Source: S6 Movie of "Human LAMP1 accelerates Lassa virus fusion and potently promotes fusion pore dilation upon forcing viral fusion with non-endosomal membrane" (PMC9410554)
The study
The authors put the Lassa virus glycoprotein on HIV-1-based pseudoviruses and follow single particles on living cells, with or without human LAMP1 (an intracellular receptor for Lassa virus), to study the steps of membrane fusion.

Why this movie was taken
It is an example from the acid-triggered protocol. Particles were bound in the cold to chicken DF-1 fibroblasts carrying an empty vector (pQCXIP, no human LAMP1). The cells had been treated with Bafilomycin A1 to block endosome acidification; warm pH 5.0 buffer was then added and kept on during imaging. Only the particles are labelled: mCherry (red) is a viral content marker that can leave through a large enough opening; YFP-Vpr (green) stays with the viral core and dims at low pH. Both together look yellow. Images are maximum projections of 4 planes 1.5 µm apart, taken every 6 s for about 1 h. A white arrow marks the particle of interest. The clock reads min:s; playback is slowed in places. Scale bar 2 µm.

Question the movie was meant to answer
Do the red and green signals of the marked particle change after acid is added, and if so, when and how?

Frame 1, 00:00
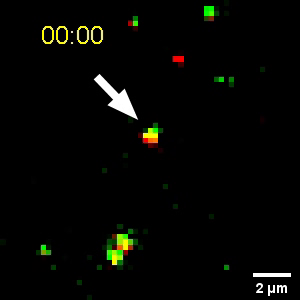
Lassa pseudoviruses sit on an unlabelled chicken fibroblast, held there by their glycoprotein, which in other work binds surface α-dystroglycan through GP1. Normally the virus is endocytosed. Falling pH then makes GP1 release that receptor and engage LAMP1, and GP2 refolds to merge the viral and endosomal membranes. Here Bafilomycin keeps endosomes from acidifying, so the pH 5.0 buffer has to supply the trigger, probably at the plasma membrane. These cells lack human LAMP1, and chicken LAMP1 is reported not to support Lassa entry, so the test is how far acid alone can drive fusion.

The two labels separate the possible steps. Protons leaking into the virion should dim YFP-Vpr. A fusion pore would connect the interior to the neutral cytoplasm and restore YFP, and mCherry would escape only if the pore widens enough. Lysis into acid would also release mCherry, but without YFP recovery.

At the start the marked particle carries strong YFP-Vpr and mCherry together, so its content is retained and its interior is probably still near neutral. The slight offset between labels recurs in neighbouring particles, so it is probably channel misalignment. Some neighbours carry mainly one marker and would be poor reporters; the larger double-labelled cluster probably holds several virions.

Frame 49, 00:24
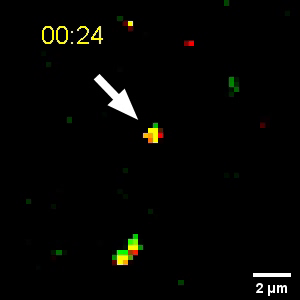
The marked particle has not fused or lysed in these first 24 s: it keeps both mCherry and YFP-Vpr, so its content is still enclosed and its core has not clearly acidified. YFP-Vpr looks weaker relative to mCherry at about 00:12 but is back by 00:18. A dip of that size is within the frame-to-frame flicker of so small a spot, so I would not read it as proton entry followed by a pore. If acid is already acting on the glycoprotein outside, any refolding that has begun has not yet visibly breached the viral membrane.

The particle also stays nearly in place, as expected if it is held at the cell surface. The larger cluster now resolves into two adjoining double-labelled spots, which supports the idea that it holds more than one virion. The bright YFP-rich neighbour drifts toward the edge of the field before it is lost, so its disappearance probably reflects movement out of view, not quenching.

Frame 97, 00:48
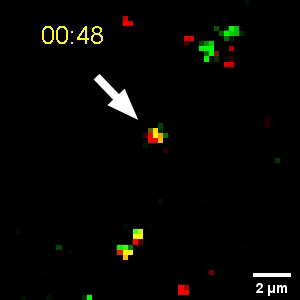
The marked virion still shows no clear breach of its membrane at 00:48: mCherry stays concentrated in it, so no opening large enough to release content is evident. YFP-Vpr looks weaker relative to mCherry at 00:30 and 00:36, partly recovers at 00:42, then covers less of the particle again at 00:48. That could be the start of slow proton entry, but without a sustained fall it is still within flicker, and the partial recovery is not evidence of a pore.

The two adjoining particles draw slightly apart, both keeping both labels, which strengthens the case for separate virions. A small neighbour that showed both labels at 00:24 is mainly mCherry afterwards. Its core may have acidified, but its YFP was too weak to be sure.

The YFP-rich patches that appear abruptly at 00:48, with mCherry displaced beside them, are probably loosely attached or floating particles that moved between exposures, not virions separating from their content.

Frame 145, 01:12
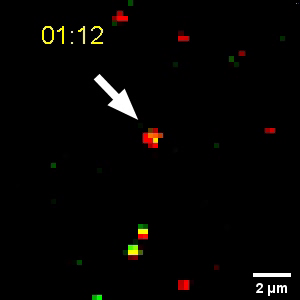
The marked virion is probably acidifying inside while its membrane still holds its content. YFP-Vpr is down to about a third of its starting level at 01:00, partly returns at 01:06, then is about 40% at 01:12. Single steps are close to flicker, but mCherry keeps its level throughout, so the weakening I left open at 00:48 now looks like a real slow trend. A focus change is unlikely because the two labels do not dim together. Bleaching shared by the field is less likely because the lower adjoining virion still keeps about two thirds of its YFP-Vpr; the upper one falls to about half at 01:12, so it may be starting to acidify as well.

Protons could be seeping through the lipid envelope, or through small defects made by acid-activated glycoprotein; these frames cannot separate the two. Retained mCherry argues against lysis or a wide pore, and without a sustained YFP recovery there is no sign of connection to neutral cytoplasm.

The YFP-rich patches are gone by 00:54, which fits particles drifting past.

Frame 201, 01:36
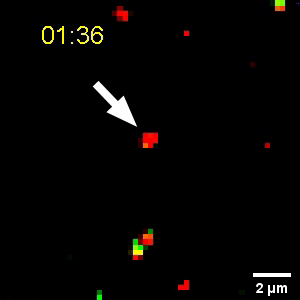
The marked virion has now acidified inside with its envelope still closed to protein: the slow trend I suspected at 01:12 becomes a clear loss. YFP-Vpr is near 30% of its starting level at 01:18 and 01:24, below 20% at 01:30 and about a tenth by 01:36, while mCherry stays at full strength. YFP dims as its chromophore takes up protons, so pH 5 buffer has probably reached the core through an envelope that leaks protons but still holds mCherry. The fall, spread over about a minute from 00:36, suggests a slow leak rather than sudden rupture. Whether glycoprotein refolding opens that leak is still unresolved.

Bleaching alone is unlikely, since the lower of the two adjoining virions keeps strong YFP-Vpr. Its partner has been near half its starting YFP since 01:12 and is at about a quarter by 01:36, with mCherry unchanged, so it is probably acidifying too, slightly behind the marked virion.

Nothing yet indicates fusion. The dimmed core is now a useful baseline: a pore to neutral cytoplasm should make YFP-Vpr recover, with mCherry lost only if the pore dilates.

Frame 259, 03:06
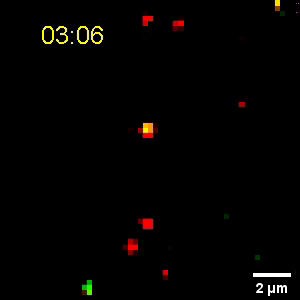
The marked virion's core has partly regained YFP-Vpr, so it has either re-neutralised in part or acidified less completely than it seemed; a small fusion pore is possible but not established. At 02:00 YFP-Vpr is under a tenth of its starting level. By 02:06, one 6 s interval later, it is back to about 60%, then it varies between roughly 30 and 50% through 02:24, 02:42 and 03:06. A stable connection to neutral cytoplasm should restore the signal more fully and hold it. A pore that opens and closes, several cores in one particle, or a compartment whose acidity fluctuates could each give a partial return. mCherry stays strong, so there is no wide pore, and lysis into acid would not restore YFP.

The two adjoining virions now show only mCherry. The upper one has been losing YFP since about 01:12 and the lower one mainly since 01:48, so their cores have probably acidified later than the marked one, each on its own schedule. They keep dimming while the marked virion brightens, which argues against a general rise in pH or a focus change as the cause of its return.

Full and lasting recovery is the test for a pore.

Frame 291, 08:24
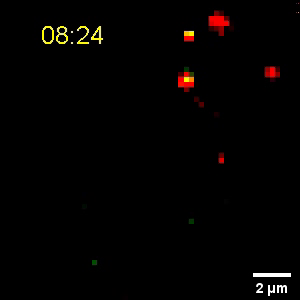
The marked virion most likely remains incompletely acidified and closed to protein, with no lasting connection to the cytoplasm. The partial YFP-Vpr return continues at 03:24, weakens at 03:42 and is nearly gone by 04:06, so it lasted about a minute and a half without reaching the starting level. YFP then swings: up at 04:24 and 05:06–05:42, low from 06:06 to 07:24, about half the starting level at 07:42 and a third at 08:24. A small pore that repeatedly opens and reseals is conceivable, but fluctuating acidity or changing depth in a dim spot is at least as likely. At 08:24 a nearby particle also looks brighter in YFP.

mCherry stays strong throughout, so the virion has neither lysed nor opened a wide pore. It has also travelled gradually, about 3 µm in five minutes, whereas early on the two adjoining virions do not share that shift. Drift of the whole field alone therefore does not explain it; movement with the cell surface or uptake into a vesicle might. The adjoining pair can no longer be followed after 04:42.

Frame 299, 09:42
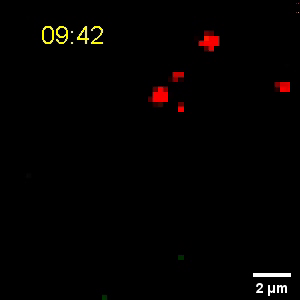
The marked virion remains largely acidified with its envelope closed to protein, and it shows no stable connection to neutral cytoplasm. Its YFP-Vpr is about a tenth of the starting level at 08:42, over a third at 09:06, a quarter at 09:24 and undetectable at 09:42. A stable pore to the cytoplasm would not let the core go dark again, so this fits the same reversible swings as before. mCherry stays concentrated throughout, so neither lysis nor a dilated pore is evident. If acid has refolded some glycoprotein, the refolding has not produced a lasting pore here, as might be expected without human LAMP1, though one virion cannot prove that.

A smaller nearby particle that was bright in YFP at 08:24 is mainly mCherry by 09:06, but it moves and flickers too much to date its acidification.

The virion travels another 1.6 µm or so. The larger mCherry-bright neighbours share part of this shift but differ sideways, so common drift or cell movement probably combines with local motion of the surface or of vesicles.

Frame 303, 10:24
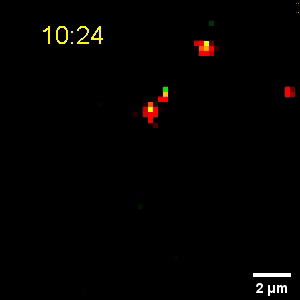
The marked virion still shows no fusion pore. Its core probably remains mostly acidified inside an envelope that holds mCherry. YFP-Vpr is not evident at 10:06, then reappears at 10:24 at about a quarter of its starting level, but the large upper neighbour and the small adjacent particle also brighten in YFP in that frame. Independent virions are unlikely to open pores together, so a shared cause, such as a small focus change or a brief shift in external pH, is more plausible. YFP would have to stay up in the marked virion alone to suggest connection to neutral cytoplasm.

Its mCherry looks more spread at 10:06, but the total is not reduced, and it is concentrated again by 10:24. This was blur or a small focus change, not lysis or escape through a wide pore. The small particle likewise regains both labels, so its earlier YFP loss cannot be read as lasting acidification.

The virion moves about another 1 µm, farther than its larger neighbours, consistent with local membrane or vesicle motion added to any drift.

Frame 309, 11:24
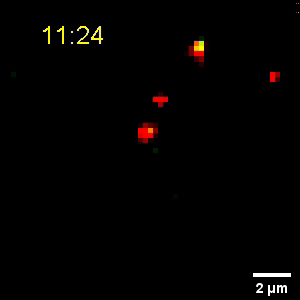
The marked virion still shows no lasting fusion pore: its core probably remains acidified inside an envelope that holds mCherry. The YFP-Vpr seen at 10:24 is weak by 10:42, barely detectable at 11:06 and only a small remnant at 11:24. Continued contact with neutral cytoplasm should have kept it bright, whereas mCherry stays concentrated, which argues against lysis or a wide pore.

The upper neighbour instead keeps clear YFP-Vpr throughout, so the shared cause I favoured at 10:24 does not fully explain its signal. It may be acidified incompletely, hold several cores, or have been re-neutralised; its earlier history is too uncertain to choose. The small adjacent particle is again mainly mCherry by 11:06.

The marked virion travels a further 1.2 µm or so, away from these two particles, which shift much less, while another neighbour moves roughly the opposite way. That favours local movement of membrane or vesicles over common drift, but does not show whether the virion is internalised.

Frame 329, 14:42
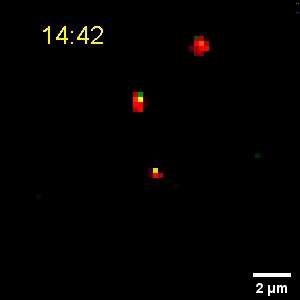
The marked virion shows another partial return of YFP-Vpr, no larger than its earlier swings, so it gives only weak support for a fusion pore; its identity is also less secure than before. It and the small adjacent particle converge until they cannot be told apart at 12:24–12:42, then separate to nearly 4 µm by 14:42. Brightness and direction suggest that the small particle passed by while the marked virion turned back toward the upper neighbour, since the latter stays about twice as bright in mCherry just after they part, but an exchange of identities cannot be excluded. The two virions did not stay joined, so they were probably carried independently by the membrane or by vesicles.

In the presumed marked virion, YFP-Vpr rises gradually from about an eighth of its starting level at 13:06 to a third at 14:06–14:42. The upper neighbour's YFP falls over the same period, which argues against shared brightening. mCherry remains, so any pore would be narrow and lysis is unlikely. Fluctuating acidity around the particle could look the same, and the small particle's YFP also flickers up at 14:42.

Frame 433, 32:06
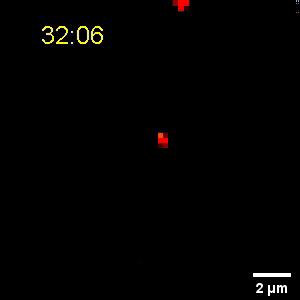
The virion in view at 32:06 has probably not completed fusion: it holds concentrated mCherry with only a trace of YFP-Vpr, as expected of a closed, acidified particle. It is probably the marked one. After the crossing it can be followed sample by sample in steps of about 1 µm or less, and the upper neighbour leaves the field around 17:06. The weak link is a 2.7 µm jump between 28:42 and 29:06, just after mCherry grows faint at 28:06–28:24; no other comparable particle is then in view.

The partial YFP recovery does not last. It fluctuates at roughly a quarter of the starting level through 18:42, while the virion barely moves, then falls to a few per cent from 19:24, with only brief glimmers such as 21:06 and 25:42. The core has therefore become more completely acidified, and no stable pore has formed.

mCherry is by now about half its early level. It declined from about 13 to 20 min with no bright YFP core, so a wide pore does not explain it; bleaching, greater depth or exchanged identity might. After its jump the virion advances about 2 µm by 32:06, consistent with membrane or vesicle transport.

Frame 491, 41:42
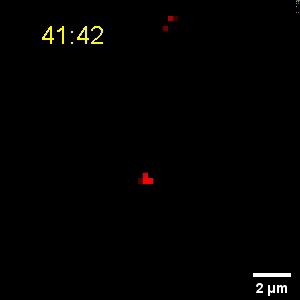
The virion in view shows no fusion and behaves as a closed, acidified particle. It keeps its mCherry through most of the interval, while YFP-Vpr is only a trace at 32:06 and 35:24 and is not detectable from 36:42 on. Continued contact with neutral cytoplasm should have kept the core bright, although bleaching may now add to the YFP loss.

At 40:06 mCherry almost vanishes, which alone could suggest content release. However, it is bright again at nearly the same place by 41:42, and released protein would not return. No YFP-Vpr brightens at 40:06 either, as a core re-neutralised through a wide pore should. A brief focus loss is more likely, though replacement by another particle cannot be ruled out.

The virion also changes its motion: after moving about 2 µm by 33:42, it stays within roughly 1 µm from 35:24. Its membrane site or vesicle has probably become more confined. Its identity with the originally marked virion remains unproven.

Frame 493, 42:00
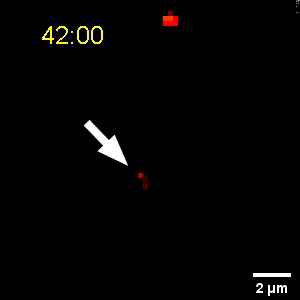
The marked virion has either begun to lose its content or briefly slipped out of focus, and this frame cannot yet separate the two. Its mCherry falls from a bright, compact spot at 41:42 to a faint, scattered remnant at 42:00, while it stays within a few tenths of a micrometre of the same site. Another particle brightens in mCherry over the same interval, so dimming of the whole field is unlikely, though the two could lie at different depths.

No YFP-Vpr appears as mCherry fades. A wide pore to neutral cytoplasm should leave a brightening core, so the frame gives no support for fusion; lysis into acid would fit better, if the loss lasts. The similar dip at 40:06 reversed, so persistence is again the test.

The authors' arrow now points to this virion, which makes its identity with the originally marked one more likely than I allowed at 41:42.

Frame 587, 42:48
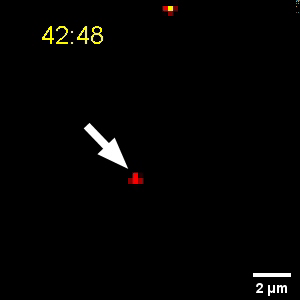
The marked virion still holds its content, so the mCherry loss I left open at 42:00 was not release. Its mCherry brightens by 42:12, fades again at 42:24, then is compact and bright at 42:36 and 42:48, all within about half a micrometre of the same site. Protein lost through lysis or a wide pore would not return, so these swings probably reflect small changes in depth or focus and noise in a dim spot.

YFP-Vpr stays undetectable in the virion throughout. This fits a core still acidified behind an envelope that leaks protons but retains protein, with no sign of connection to neutral cytoplasm. The other virion in view shows YFP-Vpr on and off and brightly at 42:48, so YFP can still be detected this late, although the marked virion may have bleached more or carried less. That flicker is too irregular to report fusion in the other virion.

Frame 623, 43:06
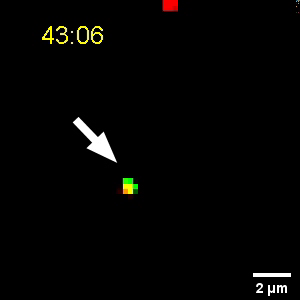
The marked virion's core has probably re-neutralised through a small fusion pore, the strongest evidence for one so far. YFP-Vpr, undetectable through 42:48, appears by 42:54 and stays bright at 43:00 and 43:06, so the change took no more than about one 6 s interval, far faster than the gradual dimming early on. With pH 5.0 buffer still outside, the likeliest neutral source is the cytoplasm, reached once refolded glycoprotein has joined the two membranes. The return is also fuller than any earlier one: it regains at least the brightness the virion had at the start, where the early returns reached about 60% at most. The other virion loses its YFP over the same frames, which argues against a shared pH or focus change.

mCherry nearly disappears at 43:00 but is back by 43:06, so it was not released, and the pore is probably still too narrow for protein to pass. The recovery also shows that the core's YFP had been mainly quenched, not bleached as I allowed earlier.

An overlapping particle or a vesicle losing acid could look similar, so persistence remains a test.

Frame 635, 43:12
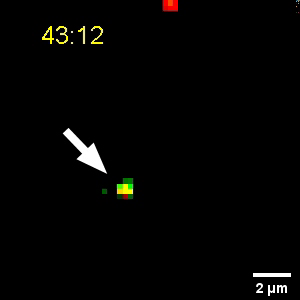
The marked virion's core stays re-neutralised, which modestly strengthens the case for a small fusion pore that remains open. YFP-Vpr is bright for a fourth consecutive frame, about 18 s after it appeared at 42:54. A pore that closed at once might let acid seep back in, but the early acidification took over a minute, so 18 s cannot rule out reclosure.

mCherry remains strong and overlaps YFP-Vpr at least as well as at 43:06, so the virion still retains its content and any pore is probably too narrow for the protein to leave. The two labels shift together by about a quarter of a micrometre, which makes a second particle passing over less likely. A vesicle losing its acid is still possible.

The other virion regains only a trace of YFP, so a shared pH or focus change does not explain the signal. Without human LAMP1, the pore may lack help in widening, but that is a guess from one particle.

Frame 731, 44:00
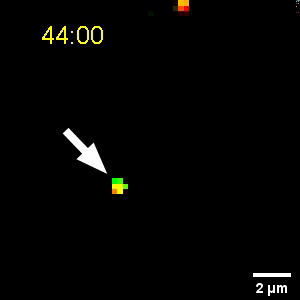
The marked virion's core stays re-neutralised, so a small fusion pore that remains open is now the best explanation. YFP-Vpr is at or above its starting level in every sample through 44:00, about 66 s after it appeared. The partial return near 02:06–03:42 lasted at least as long, so duration alone does not separate the two; what differs is that this signal is full and steady. The early acidification took about a minute, so a promptly reclosed pore should by now have let the core dim, if the virion is still exposed to acid and its envelope leaks as before.

A vesicle losing its acid fits less well: the core would have to re-neutralise through that same slow leak, yet YFP returned within about 6 s. A leakier envelope could still allow it.

mCherry weakens at 43:24 and 43:54 but is strong again each time within about 12 s, so it was not released; the pore has probably not dilated enough for the protein to pass. The other virion remains mainly mCherry with flickering YFP, so a shared pH change is unlikely. Acid therefore probably opened a pore without human LAMP1, but enlargement has not followed so far.

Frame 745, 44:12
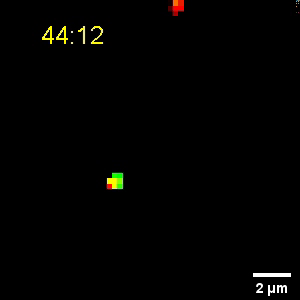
The marked virion's core stays re-neutralised and its content stays inside, so the state reached by 44:00 has not visibly changed. YFP-Vpr is still bright about 78 s after it returned, which adds a little support for a small fusion pore that remains open. mCherry still overlaps it strongly, so the pore is probably still too narrow for the protein to escape.

YFP-Vpr sits slightly to one side of mCherry, but a similar offset was present before any acidification, so it is more likely channel misalignment than a core leaving its content. Both labels move together by roughly a quarter to a third of a micrometre, as one virion would on a moving membrane or vesicle.

The other virion loses most of its YFP again while the marked one keeps its own, so the two still do not share a pH or focus change.

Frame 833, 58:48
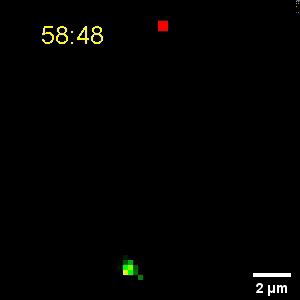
The marked virion most likely stays connected to neutral cytoplasm through a fusion pore that never widens enough to release its protein. YFP-Vpr stays bright in every sample to 58:48, about 16 min after it returned, mostly at or above its starting level. Persistence alone cannot exclude a vesicle that lost its acid, since Bafilomycin would block re-acidification; the rapid, full recovery remains the better argument for a pore.

mCherry holds a steady average from 44 to nearly 58 min. It almost vanishes at 45:30 and returns by 45:48, and it is still strong at 57:48. It is low at 58:12, partly back at 58:30 and low again at 58:48, so the last frames look like the same reversible dips, though a release in the final seconds cannot be excluded. In another acid-triggered particle from this study, release removes over 90% of mCherry between samples and it stays away while the YFP core remains; that is not seen here. The separate mCherry spot near 56:12 is probably another particle, as released protein would disperse.

The virion travels about 4.6 µm, nearly half of it in the first 2.6 min, with its labels together. Acid alone thus probably opens a pore without human LAMP1, which may normally help it enlarge.

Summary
Lassa glycoprotein holds the pseudovirus on a chicken fibroblast, and acid should refold GP2 to merge the viral and cell membranes. Bafilomycin blocks endosome acidification, so the pH 5.0 buffer supplies the trigger, without human LAMP1. The marked virion starts with YFP-Vpr and mCherry together. Between about 00:36 and 01:36 its YFP-Vpr falls to about a tenth while mCherry stays, so protons have probably reached the core through an envelope that still holds protein. From 02:06 to 03:42 YFP partly returns, to about 40% on average, and it keeps swinging at lower levels until 18:42; from 19:24 to 42:48 it is almost absent. These returns are partial and reversible, so they do not show a stable pore. YFP-Vpr is absent at 42:48, returns by 42:54 to at least its starting level and stays bright to 58:48. A small fusion pore to neutral cytoplasm is the best explanation. mCherry stays with the core, apart from brief dips, to at least 57:48, so the pore probably stays too narrow for protein.

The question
Yes for YFP, largely no for mCherry. YFP-Vpr dims gradually over about a minute, is largely lost by 01:36, and returns in full within one 6 s interval, between 42:48 and 42:54. mCherry is not released then: it dips at 43:00 and is back at 43:06. Its slow decline to about half, from about 13 to 20 min, comes long before the recovery. Low values at 58:12 and 58:48 resemble earlier dips that reversed; a release in the last seconds cannot be excluded. The pore is inferred from YFP. The virion can be followed through the movie except for two weak links: a crossing with another particle near 12:24–12:42, and a 2.7 µm jump between 28:42 and 29:06.

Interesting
1. The core acidifies about 41 min before its full YFP recovery. Without human LAMP1, the glycoprotein may rarely complete pore opening; in other work, forced fusion at the cell surface at pH 5.0 was low without LAMP1 and strong with it (PMC5750398). This is tentative, from one virion; compare waiting times for many virions with and without human LAMP1.

2. Neighbouring virions acidify at different times: YFP falls to half at about 01:00 in the marked one, 01:12 in the upper adjoining one and 01:50 in the lower. Envelopes may differ in proton permeability, or acid-activated glycoprotein may make small defects. The order is fairly clear, its cause unknown. Compare particles lacking glycoprotein or carrying a fusion-dead mutant.

3. The marked core's YFP partly recovers from 02:06 to 03:42 while its two neighbours keep dimming. A small pore that opens and reseals is one possibility; fluctuating acidity, several cores in one particle, or depth changes are others. The return is clear, its cause open. Image faster with a second, brighter pH sensor, and test whether the swings persist with a fusion-dead mutant.

